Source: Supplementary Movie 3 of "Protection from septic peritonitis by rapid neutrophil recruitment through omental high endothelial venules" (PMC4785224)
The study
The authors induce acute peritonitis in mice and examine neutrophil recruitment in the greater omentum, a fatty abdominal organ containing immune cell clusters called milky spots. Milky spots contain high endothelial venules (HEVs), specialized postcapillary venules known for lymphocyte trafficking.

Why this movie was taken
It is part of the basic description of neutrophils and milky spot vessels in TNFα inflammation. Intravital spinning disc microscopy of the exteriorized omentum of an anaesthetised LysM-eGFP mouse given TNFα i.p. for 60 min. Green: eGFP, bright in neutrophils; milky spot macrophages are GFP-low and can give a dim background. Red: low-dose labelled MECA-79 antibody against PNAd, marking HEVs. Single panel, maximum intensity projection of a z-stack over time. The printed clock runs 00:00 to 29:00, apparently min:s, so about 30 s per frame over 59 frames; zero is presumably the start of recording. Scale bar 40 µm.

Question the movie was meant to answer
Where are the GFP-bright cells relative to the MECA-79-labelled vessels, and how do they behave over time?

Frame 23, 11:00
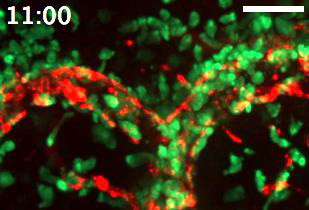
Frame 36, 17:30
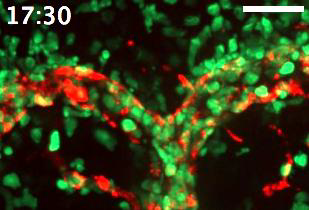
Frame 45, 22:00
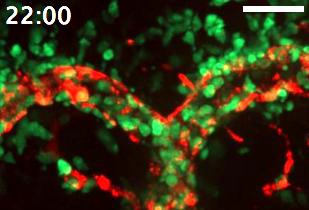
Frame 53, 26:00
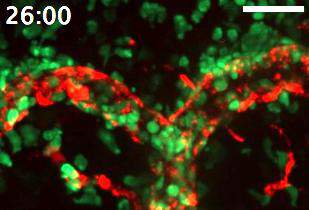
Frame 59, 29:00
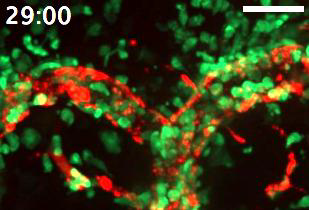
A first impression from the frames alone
Capillary-width labelled route in which a neutrophil shuttles back and forth and displaces the label. Seen: after appearing outside the left arm, a very bright neutrophil becomes a smooth capsule, reverses direction between about 19:00 and 26:00, and ends at the labelled fragment. Another cell follows the same route from 24:00. The strand is faint until about 17:00. After 24:30 it becomes a smooth, evenly filled tube about 5 µm wide between the upper and lower cells, and the label drops where a cell sits. Established: stiff, activated neutrophils can lodge in capillaries. Inference: neutrophils may be plugging or probing a side vessel off the HEV, and the even label could be antibody-containing plasma trapped between two cells rather than PNAd on the wall. If so, the apparent exit from the left arm was entry into a branch. Cells crawling along the outside of the tube remain possible.

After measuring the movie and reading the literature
Neutrophil shuttles inside a thin omental side vessel
In one inflamed mouse omentum, a white blood cell that seems to leave a special venule instead appears to move back and forth inside a thin side vessel, pushing labelled material aside, while a second cell closes in behind it; whether it blocks blood flow was not tested.

The tests that would settle this could not be run: no z-slices, no vessel marker along the whole route and no flow tracer are available. What follows concerns one route, one bright cell and one follower in one movie.

Neutrophils leaving an omental HEV should cross its wall and wander through tissue. One bright cell does something else. It emerges at the lower wall of the left arm at about 14:30, rounds into a smooth capsule 13-19 µm long, and follows a curved path about 50 µm long to a labelled fragment. It goes to 43 µm, back to 31, on to 47, then reverses twice more by 5-8 µm before entering the fragment. Most steps are 5-18 µm/min.

The path is a faint red strand from the start and brightens after 17:00 and again after 24:30. Where label is strong on both sides of the cell, red beneath it is lower in 5 of 5 frames, once by only one grey level; it is below every measurable flank in 18 of 24 frames. Against this, it is below both flanks in only 7 of 13 frames, because early frames have almost no label above the cell, and exclusion is weak at f50 and f57. The link survives detrending (r -0.59 to -0.76 at 37-43 µm, but -0.27 at 33 µm); circular shifts give p = 0.043, weaker than the shuffle value of 0.0005. Bright cells elsewhere do not erase red (261 blobs), nor do cells over a second filling strand at the right (14 of 14 frames). In a maximum projection, a cell outside the tube, or wall-fixed label, should leave red visible. A shared lumen is the simplest reading.

A second cell follows from 24:00. The label's upper edge moves with it from 20-26 to 34 µm, but 40-46% of its area overlies label at f50-52 before this falls to 0-21%. Confinement between two cells is therefore likely only later.

Untested: that the tube is a blood capillary, that flow stops, and that motion is active. Fig. 1e shows laminin-positive side tubes on this HEV but misses most of the route; a lymphatic or perivascular channel remains possible. Late label is about four times the HEV lumen above background, so ordinary trapped plasma does not explain it; focus may add.

The paper does not report this, and 0 of 5 other movies clearly repeat it. Capillary crawling with obstruction is known in skin, liver and lymph node (PMC4192594; PMC7220926). New here is the omental HEV branch with reversals and displaced label, n = 1.

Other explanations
1) Extravasated cell crawling along the outside of the vessel: about 10%. For: many tissue cells nearby, a long-tailed cell near the same path, the second cell's early overlap with label. Against: cell-locked loss of red, not seen under cells over the right strand or elsewhere. 2) Lymphatic or perivascular channel: about 12%. For: neutrophils enter lymphatics under TNF (abstract); lymphocytes use a perivascular HEV channel (abstract). Against: joins the HEV wall to a PNAd-positive, apparently laminin-positive vessel. Not excluded. 3) z-drift or focus contributing to the label rise: about 30% for part of it. For: a faint upper-right strand comes and goes, and the right strand brightens at about the same time, f30-34. Against: sharpness steady apart from single dim frames, HEV and global red flat; cannot make cell-locked gaps. 4) Codec, crosstalk or saturation: under 3% (261 blobs; 14 frames). 5) Label newly bound to the wall: about 10% as main source; should remain visible under an intraluminal cell in projection. 6) Passive motion under oscillating pressure instead of crawling: about 30%, compatible with the main reading; 30 s frames cannot decide. 7) New antibody dose during recording: about 5%; HEV red did not rise.

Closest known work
Nearest, PMC4192594 (Harding 2014, passages read): neutrophils deform and crawl inside skin capillaries around S. aureus, with 35-40% of capillaries not perfused. Same: crawling within capillaries. Differs: skin infection, perfusion measured, no HEV branch. PMC7220926 (Wang 2020, passages read): successive neutrophils at capillary bifurcations in mouse liver and lymph node; the first obstructs the channel and flow is limited or absent. Same: successive cells in small vessels. Differs: tests branch choice; no displaced label in passages read. LEFT AS NEW: the setting (a branch of an omental HEV under TNF), repeated reversals by one cell with displacement of MECA-79 label, n = 1. Abstracts only: PMC10503216, PMC9715433, PMC5347029, PMC8962364 and PMC11710454.

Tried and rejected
Bright green erases red through display or compression: rejected (261 blobs; right strand 14 of 14 frames). Global brightening or new dose: rejected, HEV and global red flat. Shuffle p = 0.0005 as headline: withdrawn in favour of circular shifts, p = 0.043, and detrended correlation. Single-peaked width profile as proof of a filled lumen: rejected, a projection also fills in a labelled wall. 'Strand absent before 17:00': corrected, faint from the start. Movie 4 as a tracer-exclusion repeat: rejected as confounded. Right strand as a second plug: rejected, no displacement. Second cell excludes label throughout: narrowed to f53-59. Dim frames (f25, f29, f33) not interpreted.

